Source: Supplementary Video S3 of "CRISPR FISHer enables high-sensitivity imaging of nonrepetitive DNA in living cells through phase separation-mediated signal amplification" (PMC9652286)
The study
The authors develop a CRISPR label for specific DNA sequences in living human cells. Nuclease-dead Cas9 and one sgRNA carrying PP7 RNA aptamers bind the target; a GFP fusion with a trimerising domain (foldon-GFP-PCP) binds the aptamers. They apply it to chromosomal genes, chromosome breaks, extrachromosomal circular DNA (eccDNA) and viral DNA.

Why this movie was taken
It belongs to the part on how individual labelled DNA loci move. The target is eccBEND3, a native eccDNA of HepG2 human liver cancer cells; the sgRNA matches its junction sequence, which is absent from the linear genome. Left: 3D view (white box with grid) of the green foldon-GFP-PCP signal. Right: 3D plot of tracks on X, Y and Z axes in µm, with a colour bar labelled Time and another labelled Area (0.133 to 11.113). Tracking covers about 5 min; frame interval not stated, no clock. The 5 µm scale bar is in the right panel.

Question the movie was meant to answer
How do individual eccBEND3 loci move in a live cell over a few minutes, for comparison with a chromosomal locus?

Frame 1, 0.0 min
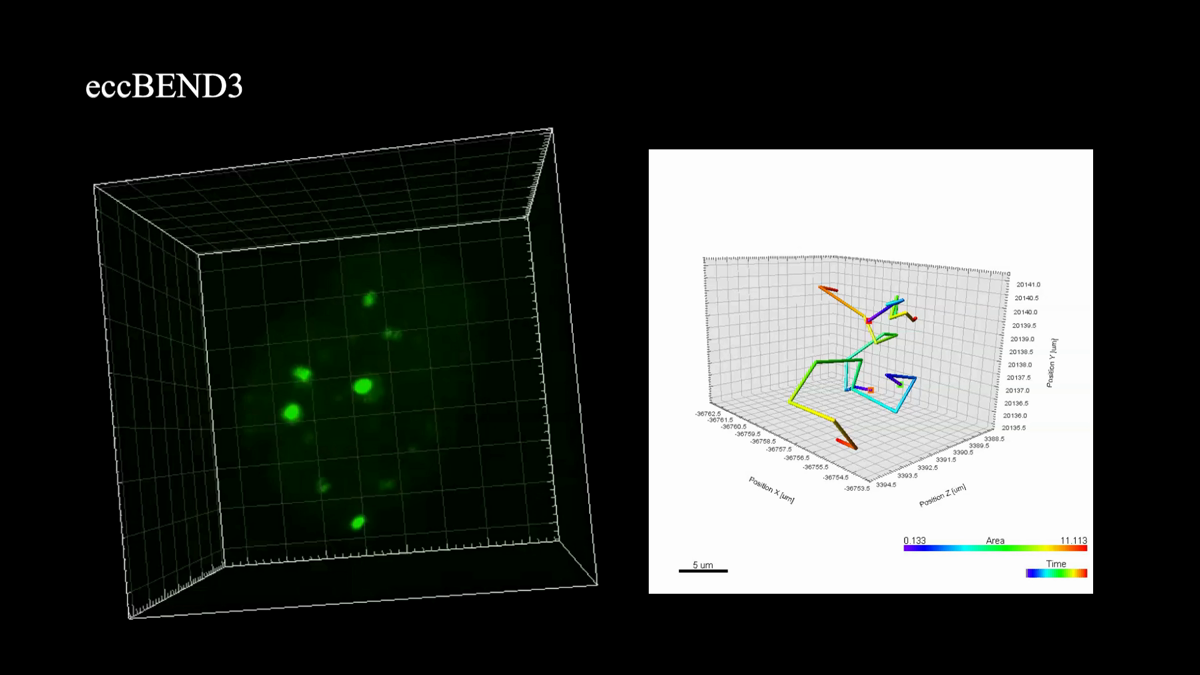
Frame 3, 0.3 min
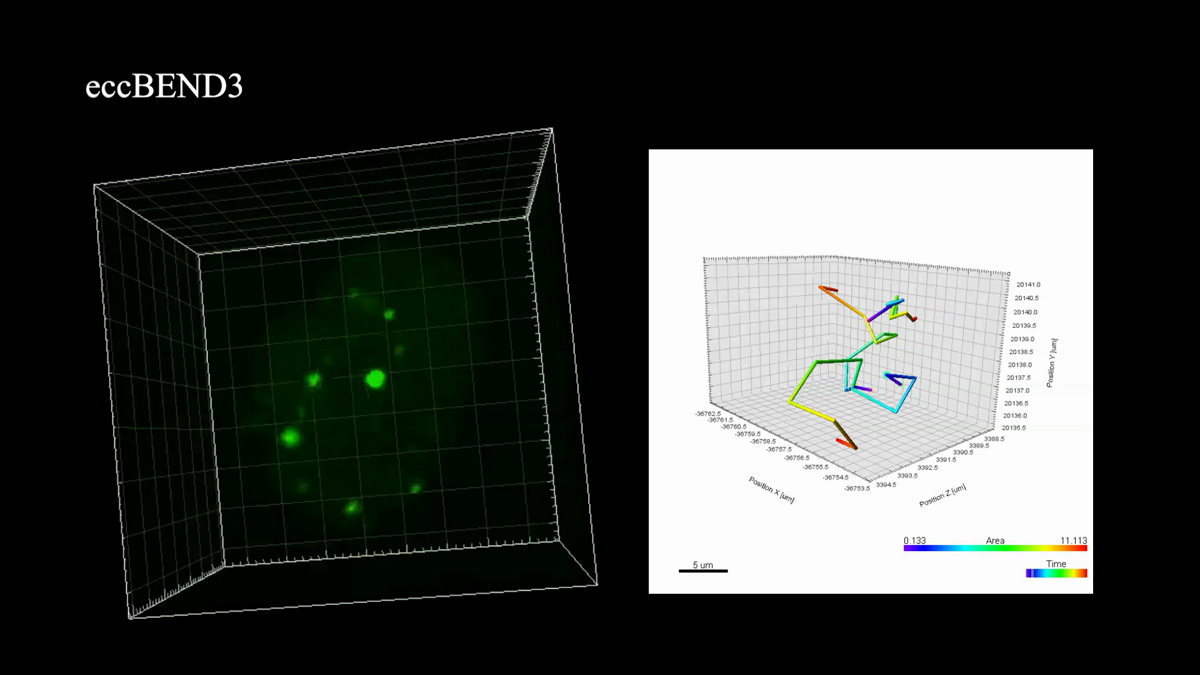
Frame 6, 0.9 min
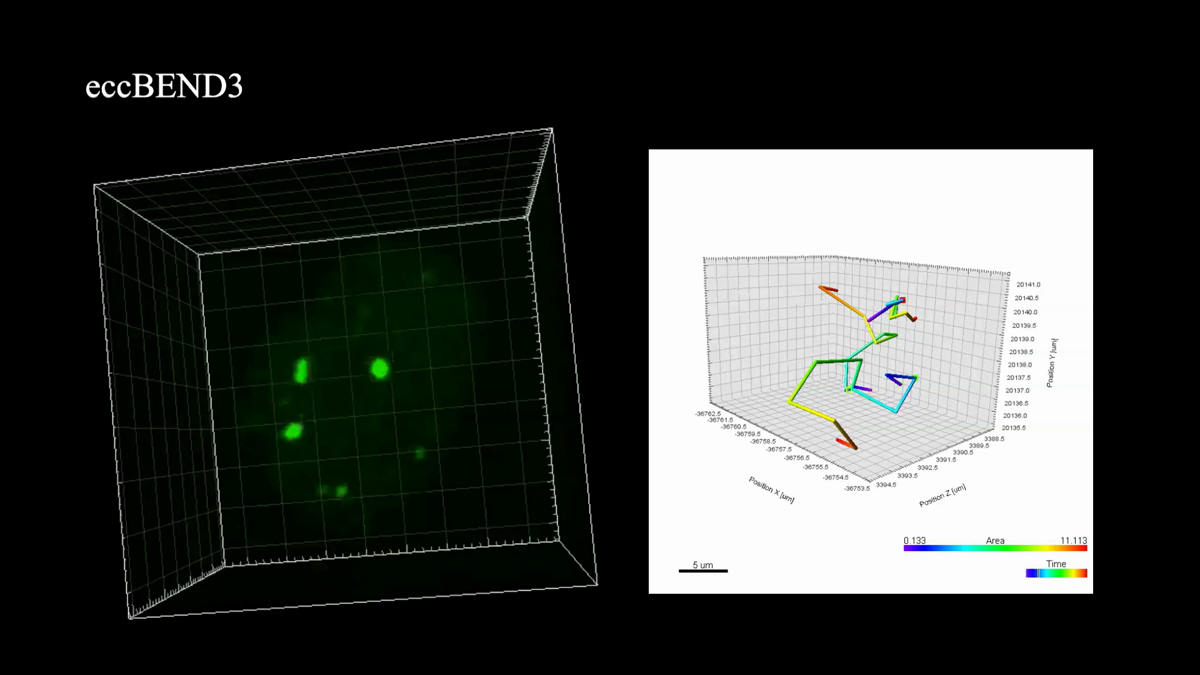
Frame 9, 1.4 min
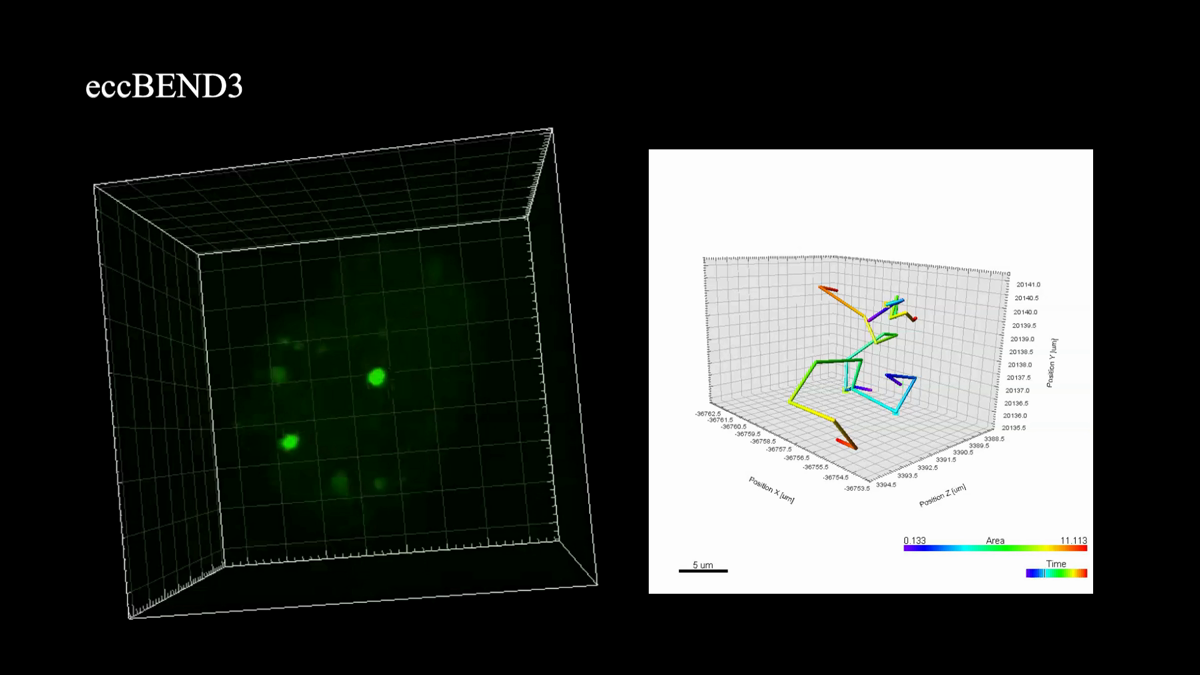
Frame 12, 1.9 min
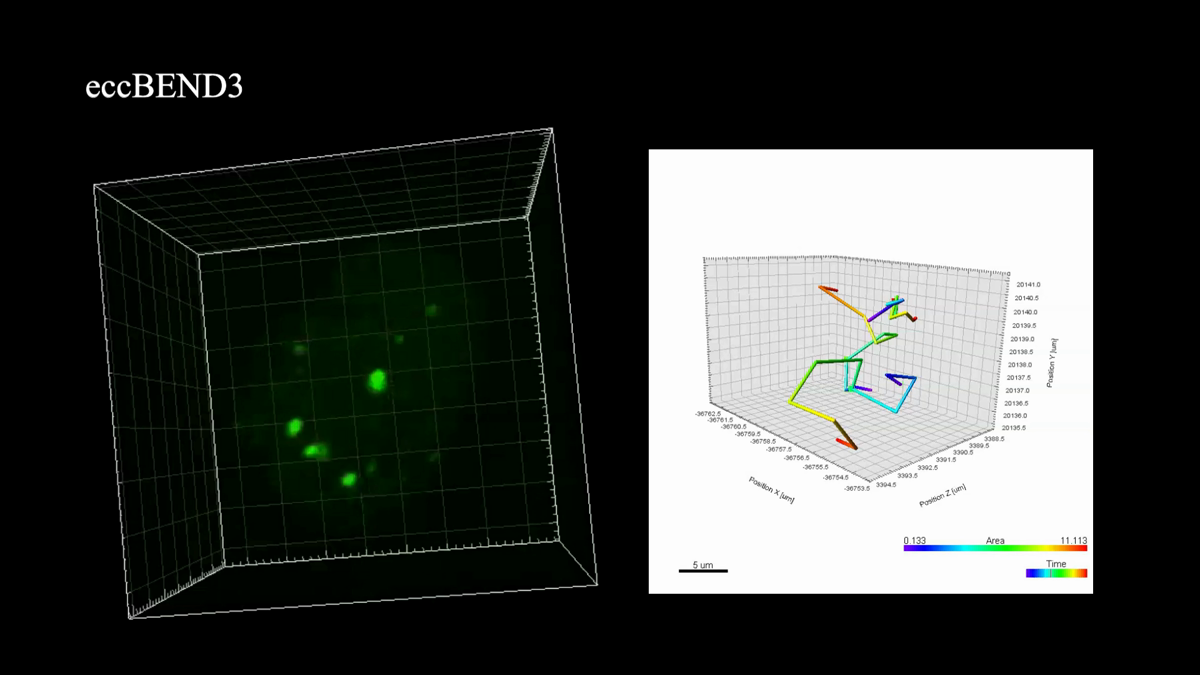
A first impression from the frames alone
One upper-left zone seems occupied in nearly every sampled frame while its signal swings from bright to barely visible. Seen: a focus lies in the same small zone at 0.0, 0.3 and 0.9 min (bright), 1.4 and 1.9 min (dim, broad), 2.4 and 2.9 min (barely visible), and 4.0, 4.5 and 5.0 min (dim, brighter, dim). Only 3.4 min lacks a clear one. The notes treated several of these as losses or newcomers. Inference: this may be one confined circle whose visible signal fluctuates much more than its sideways position, by moving in depth or exchanging foldon-GFP-PCP, or it may be a preferred site visited by successive circles. In either case, some apparent long jumps elsewhere would be linking errors. Chance reoccupation is possible because the zone is a few focus-widths wide.

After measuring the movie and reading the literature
A busy nuclear zone, no more than chance
A small area of one nucleus shows a glowing DNA-circle spot at 10 of 11 time points with widely varying brightness, but lingering spots scattered at random give an equally busy area, and the film cannot tell one flickering circle from several passing ones.

The tests that decide this came out mainly against the finding or could not be run. The zone's occupancy is no more than lingering foci give by chance in 26 of 27 settings. Whether one circle or several sat there needs faster raw stacks, a second label or FRAP, none of which is available.

The movie shows eccBEND3 circles, labelled by a self-assembling GFP scaffold, in one nucleus at 11 distinct time points about 30 s apart. The reader's sequence is real. The upper-left zone holds a bright focus at t0-t2, dim ones at t3-t4, near-noise signals at t5-t6, none at t7 and a dim one at t8-t10: 10 of 11 time points, or 8 of 11 without the doubtful two. The sharpest fall, t2 to t3, is local. Two neighbouring bright foci barely change, so it is not bleaching or display scaling. Later dimness is partly bleaching.

The zone itself is not remarkable. With a radius of 20 rather than 24 px it is occupied in 7, 6 or 4 of 11, and an adjacent zone reaches 9 of 11. A first test against independently scattered spots looked favourable at one radius, but foci persist; once linked foci are kept intact, the excess disappears.

Evidence on identity is mixed. For several foci: two lie within the zone at t3 and four within a slightly wider circle; the zone empties at t7; the t8 focus has a candidate source only outside. For one: in all other steps the nearest earlier focus was already inside, and only one focus was present in 9 of 11 time points. A total-signal dip at t3 suggested a departing focus, but much of its recovery comes from another group. I therefore lean only slightly towards several foci (55%). Depth is unlikely, because the view renders a whole z-stack. Label exchange and condensate fragmentation are untested.

Of four other movies measured, eccGABRR1 clearly repeats occupied zones with large swings; circular eccPRKCB does not, PPP1R2 does not, and linear eccBEND3 has one exception at x5.9. So no rule about circular DNA follows.

The paper plots three tracks and their lengths, in Fig. 6 and Fig. S10, without brightness or occupancy. I could not match those tracks to the zone. A later paper reports confined and hopping eccBEND3 spots in one cell. What remains is a caution: in this movie, spot identity across 30 s steps is uncertain.

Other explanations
(a) One roughly confined circle whose label or condensate fluctuates, about 25%. For: local t2-t3 drop not shared by neighbours; nearest-focus continuity inside the zone in all steps except across t7; four faint foci at t3 (14.9k together, about half of t2) could be one condensate fragmenting. Against: several foci at t3; empty t7; positions wander over the whole zone. Mechanism untested.
(b) One circle dimming by moving in depth, about 5%. Against: the left panel is a 3D view of a 0.2-um z-stack meant to include all foci. Smear during the z-scan, or leaving the stack, is still possible.
(c) Preferred site visited by successive circles, about 5%. Against: no excess over the persistence-preserving null in 26 of 27 settings.
(d) Mainly bleaching, compression or grid residue, about 10%. For: t5-t6 signals are at that level and late foci are bleached. Against: the local t2-t3 drop and the t7-t9 rise.

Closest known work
PMC12786294 (BRIGHT, 2025; opened, passages on eccDNA): same eccBEND3 in HepG2 at 0.2 s for 10 s; two spots show confined diffusion, one intermittent hopping. Same: staying and hopping circles in one cell. Differs: sub-um movement in 10 s; no zone occupancy or brightness swing in the passages read. PMC9652286 (source, opened): long eccBEND3 tracks. PMC9302380 (ecDNA hubs) and PMC9728993 (no routine ecDNA clustering in glioblastoma): search abstracts only, about clustering of large oncogene circles. Left as new: nothing established; only a caution about spot identity in this one movie.

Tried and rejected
Aligning the two 3D panels to learn which plotted track is in the zone: several orientations fit about equally (355 against 365; 109-146 for five of eight), including mirrored ones and fits at bounds, and they put different tracks in the zone. A check ran out of time. No conclusion drawn. A check (failed mask) was redone in a check, then with persistence kept in a check. Signal-conservation evidence for a departing focus was weakened by a check. Micrometre distances not given: left-panel scale is not stated and plot axes may be scaled independently.

